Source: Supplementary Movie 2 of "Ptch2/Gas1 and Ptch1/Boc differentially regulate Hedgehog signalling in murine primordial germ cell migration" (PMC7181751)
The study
The authors ask what Hedgehog signalling does in primordial germ cells (PGCs), the precursors of sperm and eggs, in mouse embryos. Around E10.5, PGCs normally travel from the hindgut region towards the paired genital ridges.

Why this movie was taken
It is one of four live recordings of embryo slices, each with a different addition: solvent (DMF), a Hedgehog agonist, a Hedgehog antagonist or an inactive control compound. This one has 40 µM purmorphamine, the agonist. A transverse slice of an E10.5 Stella-GFP embryo is cultured on a collagen IV-coated insert. Green is GFP in PGCs; grey is the transmitted-light view of the tissue. Single panel, made from confocal z-stacks (185–230 µm total depth). The methods give one time point every 15 min for at least 10–15 h; the file has 34 frames, so its exact time span is unsure. No clock, scale bar or anatomical labels are printed.

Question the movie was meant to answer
How do the PGCs behave in the slice with the Hedgehog agonist present, in speed, distance and direction of movement?

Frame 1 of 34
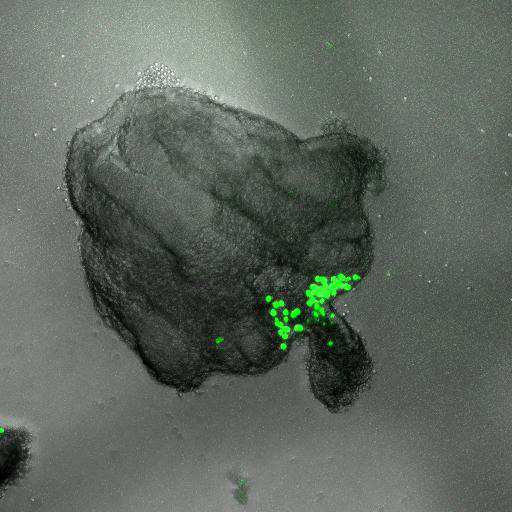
This E10.5 trunk slice catches primordial germ cells late in their migration, with most already out of the gut and gathered where the gonads will form. No labels are printed, but the lobe hanging from the body on a narrow stalk is probably the hindgut on its mesentery, and the tissue on either side of the stalk's root probably includes the two genital ridges. Stella-GFP marks the germ cells: a dense group lies on one side of the root and a looser one on the other, with a few cells near the stalk, one faint cell inside the lobe and a small outlying signal in the body wall.

In other work, PGCs crawl individually through mesenchyme, using KIT ligand for survival and motility and CXCL12 as a guidance cue, both supplied by somatic cells. Purmorphamine activates Smoothened, the membrane protein that relays Hedgehog signals, so the experiment asks whether pathway activation changes how fast, how far and in which direction PGCs travel. The drug bathes the whole slice, so it could act on the germ cells or on their somatic neighbours, and it supplies no obvious gradient to follow. The rounded, separate cells give a starting distribution; one frame cannot show motility.

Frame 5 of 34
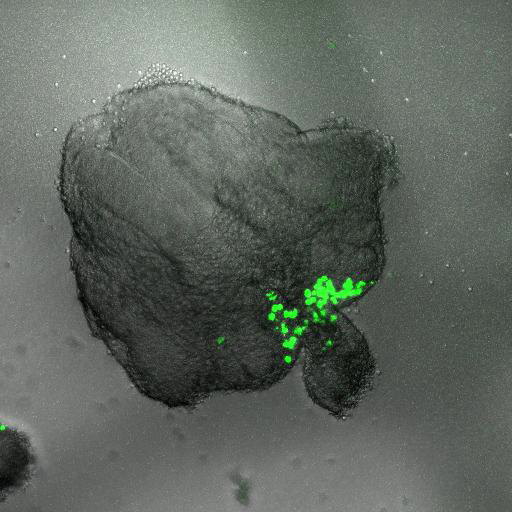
The slice is settling and spreading on its collagen IV support, and much of the germ cells' displacement so far is probably passive. Over about an hour, if frames are 15 min apart, the body wall moves outward on several sides and internal tissue boundaries blur, as expected if somatic cells flatten and spread. The lowest PGC of the looser group shifts by about as much as the nearby tissue edge, so it looks carried rather than crawling.

Within that drift, PGCs change neighbours: the dense group loosens into an arm along the tissue edge, and cells in the looser group regroup. This fits short-range motility, though uneven tissue stretching could contribute. Neither group crosses the midline or leaves its side.

The PGC at the inner end of the looser group goes from one round body to several small pieces, suggesting death by fragmentation, although strong blebbing is possible. Without the control slices, neither behaviour can be assigned to purmorphamine.

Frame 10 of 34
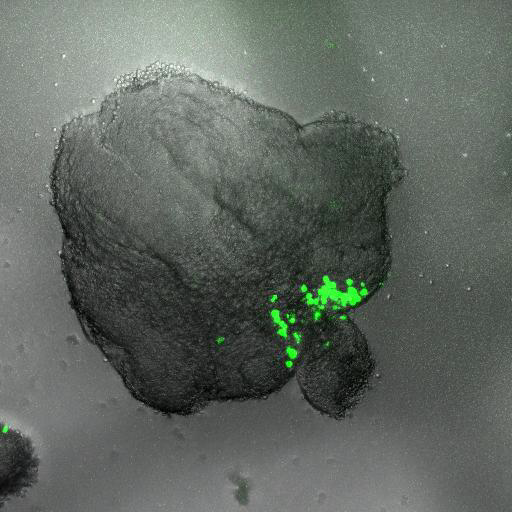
The germ cells keep reshuffling locally on their own sides, with little net travel over roughly 75 minutes if frames are 15 minutes apart. In the looser group, scattered PGCs gather into a chain beside the stalk, two near its inner end coming together as one elongated patch. The dense group packs more tightly toward its outer end, near the tissue edge, while one PGC at its inner end stands apart.

The space between the groups empties mainly because small, weak GFP signals near the stalk fade or disappear. Those cells could be dying or moving deeper; outward migration is not traceable. PGCs left in the midline are known to die when KIT ligand is lost there (PMC3188585).

Somatic tissue is still spreading, and the probable hindgut lobe broadens against the body wall. Each group moves outward by about as much as the tissue beside it, less than one cell diameter, so that shift is probably passive. The fragmented PGC draws together into one small body, but its GFP area has fallen by more than half since frame 5. A shrinking remnant fits death better than blebbing, although sinking deeper would also dim it. No sustained directional response to purmorphamine is evident here.

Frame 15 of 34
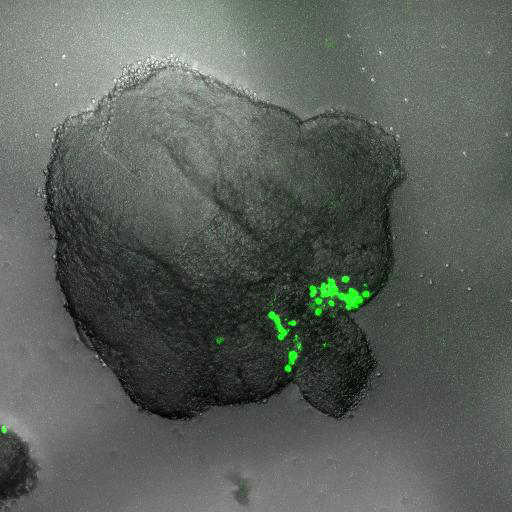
The PGCs continue to rearrange over short distances, and the dense group begins to divide into two patches. Its inner members draw outward by about one cell diameter while its outer edge moves only about as far as the body wall, and between them the PGCs thin out until an inner patch and an outer clump are almost separate. The cells are therefore gathering around two local centres rather than advancing together. Some weak signals along the inner margin vanish, exaggerating the shift there. In the looser group, the chain closes into a continuous strand, and the two lowest PGCs come into contact. Adhesion between PGCs could hold such clusters; in other work, they express E-cadherin as they aggregate near the ridges.

The innermost PGC of the looser group breaks into specks and fades within about half an hour, if frames are 15 minutes apart. After its earlier shrinkage, death is the likelier explanation, although movement deeper could also dim it.

The lobe's faint cell drifts only as far as the lobe tissue around it. The isolated body-wall signal has stayed put since the start, although the tissue seen there has slid past it by about three cell diameters, so it is probably not a PGC embedded in that tissue. Purmorphamine has not produced evident long-range or coordinated migration here.

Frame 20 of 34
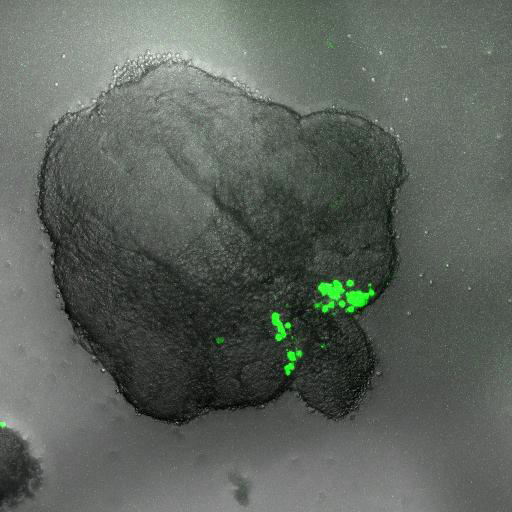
The germ cells continue to tighten into clusters rather than travel, and each group stays on its own side. In the dense group, separate PGCs at the inner end draw together until they merge into one broad patch beside the outer clump. The whole group shifts outward by only about one cell diameter over roughly 75 minutes (if frames are 15 minutes apart); the body wall moves more than half as far, and the inner cells closing up supply the rest. Crawling plus adhesion between PGCs would explain this, although overlap in the projected stack can make neighbours look fused.

In the looser group, the upper strand shortens and thickens, and a single PGC beside it moves closer. Specks next to the stalk give way to a compact body touching the lower cells, so a speckled look does not always mean death. Among the lower cells, a small PGC emerges from the larger body above, passes down to the lowest PGC and stays against it, which gives the lowest body its lobed outline. That cell may have been hidden by overlap or newly divided. The innermost PGC's remnants fade further without recovering, consistent with death or loss into deeper tissue.

Movement under purmorphamine remains short-range here; whether that differs from normal needs the solvent control.

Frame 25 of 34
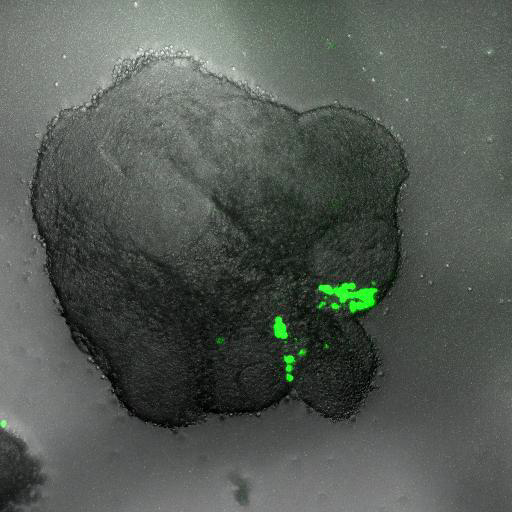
The germ cells on each side consolidate further while their groups stay in place. In the dense group, PGCs bridge the gap between the inner patch and outer clump, forming a nearly continuous mass along the tissue edge. Its inner end hardly moves and its outer end shifts by less than a cell diameter, about what the spreading body wall could account for. In the looser group, the upper strand absorbs its single neighbour and shortens into a compact clump, consistent with crawling followed by adhesion.

The lower PGCs do the opposite. They stretch into a chain and then separate into three rounded bodies, the two that had been touching at the lower end coming apart again. The lowest moves about one cell diameter, but the tissue around it and the crease beside the lobe move nearly as far in the same direction, so that step is mostly carriage. The stretching and rounding up are better evidence of active movement. The neighbour beside the stalk detaches and dims, perhaps dying or sinking deeper.

With purmorphamine present, PGCs remain motile, but their movements are short and differ in direction.

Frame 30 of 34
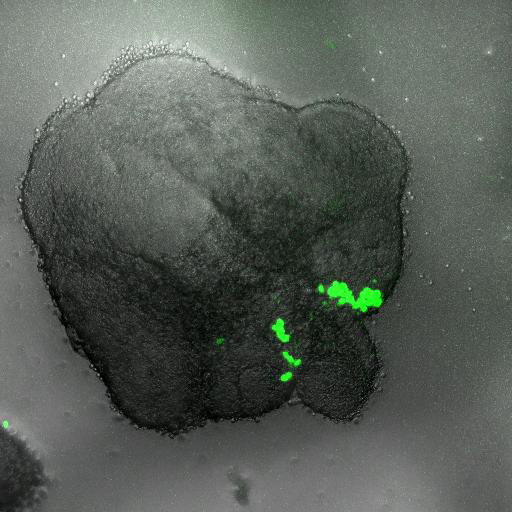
The germ cells keep exchanging contacts within their groups, with little net travel. In the dense group, the continuous mass parts and PGCs round up into two compact clumps, which are rejoined by a narrow bridge at the end of the interval. One PGC comes away from the inner tip of the inner clump and stands apart. Of the signals beneath that clump, the weaker fades, while the brighter cell persists and joins the clump. The outer edge shifts by less than a cell diameter, as does the body wall beside it, so that part may be passive.

In the looser group, the upper clump stretches toward the lower cells without joining them. The dim PGC beside the stalk touches the uppermost of the three rounded bodies and forms an elongated pair with it, so my suggestion that it was dying or sinking deeper looks wrong. The lower two draw together into one oval patch. This repeated joining and parting fits active crawling with reversible adhesion.

The lobe's faint cell breaks into specks and disappears, consistent with death or movement deeper. Even late in purmorphamine, PGC motility here remains local and without a shared direction.

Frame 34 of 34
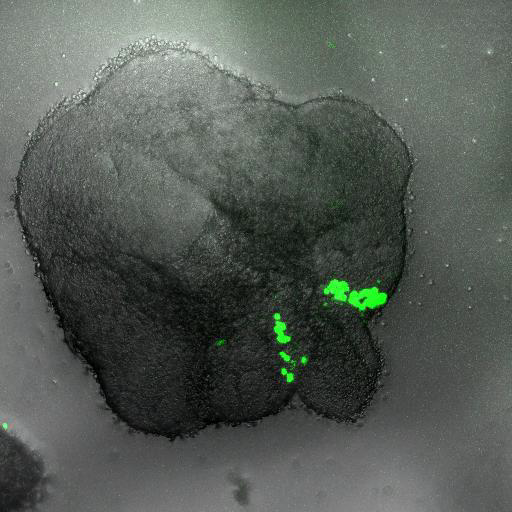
The germ cells end the recording as they have spent it, making and breaking contacts over about one cell diameter while each group keeps its side. In the dense group, the bridge between the two clumps narrows to a slight gap as its PGCs gather into the outer clump, and the cell that stood apart at the inner end now touches the inner clump. The group's outer edge again shifts only about as far as the spreading body wall.

In the looser group, the upper clump extends a PGC away from the lower cells. The pair beside the stalk parts, one PGC moving toward the lobe and leaving specks between them, perhaps shed fragments. The lowest patch resolves into two bodies. These opposing moves alongside slowly drifting tissue are best explained by active crawling with weak adhesion.

With purmorphamine present, PGCs are motile here but show little net, shared direction; any effect of the drug on speed or distance must be judged against the solvent slice.

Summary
Primordial germ cells (PGCs) move singly through somatic tissue that in other work supplies KIT ligand and CXCL12, then aggregate near the genital ridges. Purmorphamine activates Smoothened and bathes the whole slice, germ and somatic cells alike. Thirty-four frames at 15-minute intervals would cover about 8.25 h, less than the stated minimum, so times are approximate.

At the start, Stella-GFP cells lie mostly in two groups flanking the stalk of the probable hindgut lobe. By frame 10 (about 2.25 h) the somatic tissue has done much of its spreading, the lobe has broadened against the body wall, and PGCs near the stalk have thinned out. By frame 15 the dense group is dividing into an inner patch and an outer clump, which are bridged at frame 25, part, and are bridged again at frame 30. The looser group forms clumps and chains. By frame 34 two dense clumps remain on one side and small clusters on the other. Both groups end about four cell diameters from where they began, outward on the dense side and toward the crease beside the lobe on the other.

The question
This movie answers partly. PGCs remain motile with purmorphamine: neighbours join and part repeatedly, which passive drift alone explains poorly. Their own movements are mostly about one cell diameter and differ in direction. Most of the groups' net shift is carriage. The dense group's outer edge moves about four cell diameters while the body wall beside it moves nearly five, and the lowest PGC of the looser group moves slightly less than the tissue around it. The clearest movement beyond the tissue is at the dense group's inner edge, which draws outward by roughly one extra cell diameter, partly because weak cells there disappear. Speeds of individual cells were not tracked. The solvent slice also spreads and also ends with PGCs in two clustered groups flanking the midline, so that pattern cannot be credited to the agonist. A drug effect requires drift-corrected tracks from all four conditions.

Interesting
1. Separate PGCs become compact clusters (frames 1, 20 and 34). Adhesion may be replacing individual migration as they reach the ridges; untreated slices in other work also formed two clusters at the ridges (PMC2631600). Clustering is fairly clear, but projection may exaggerate contact. Membrane labelling in three dimensions and E-cadherin blockade would test this.

2. PGCs near the stalk become sparse, the looser group's innermost PGC fragments and shrinks until it is almost gone at frame 12, and the lobe's faint cell is gone by frame 30. These cells may be dying as survival signals fall, as known for midline PGCs in mice (PMC3188585). Confidence is low to moderate, because cells can sink out of view and one suspected loss recovered. A caspase reporter, added KIT ligand or Bax-deficient PGCs would discriminate.

3. The tissue around the looser group stretches, moving about two to three cell diameters near the group's inner end and nearly six near the lowest PGC, and the PGCs follow much the same gradient. Somatic spreading may therefore imitate migration in cultured slices. The lone body-wall signal does not follow: tissue slides about four cell diameters past it, so it is probably debris or a dead cell stuck to the insert, or lies in a layer anchored there. Confidence is moderate, because the tissue texture and the germ cells may lie at different depths. Labelled somatic nuclei and a germ-cell stain of that signal would test both.

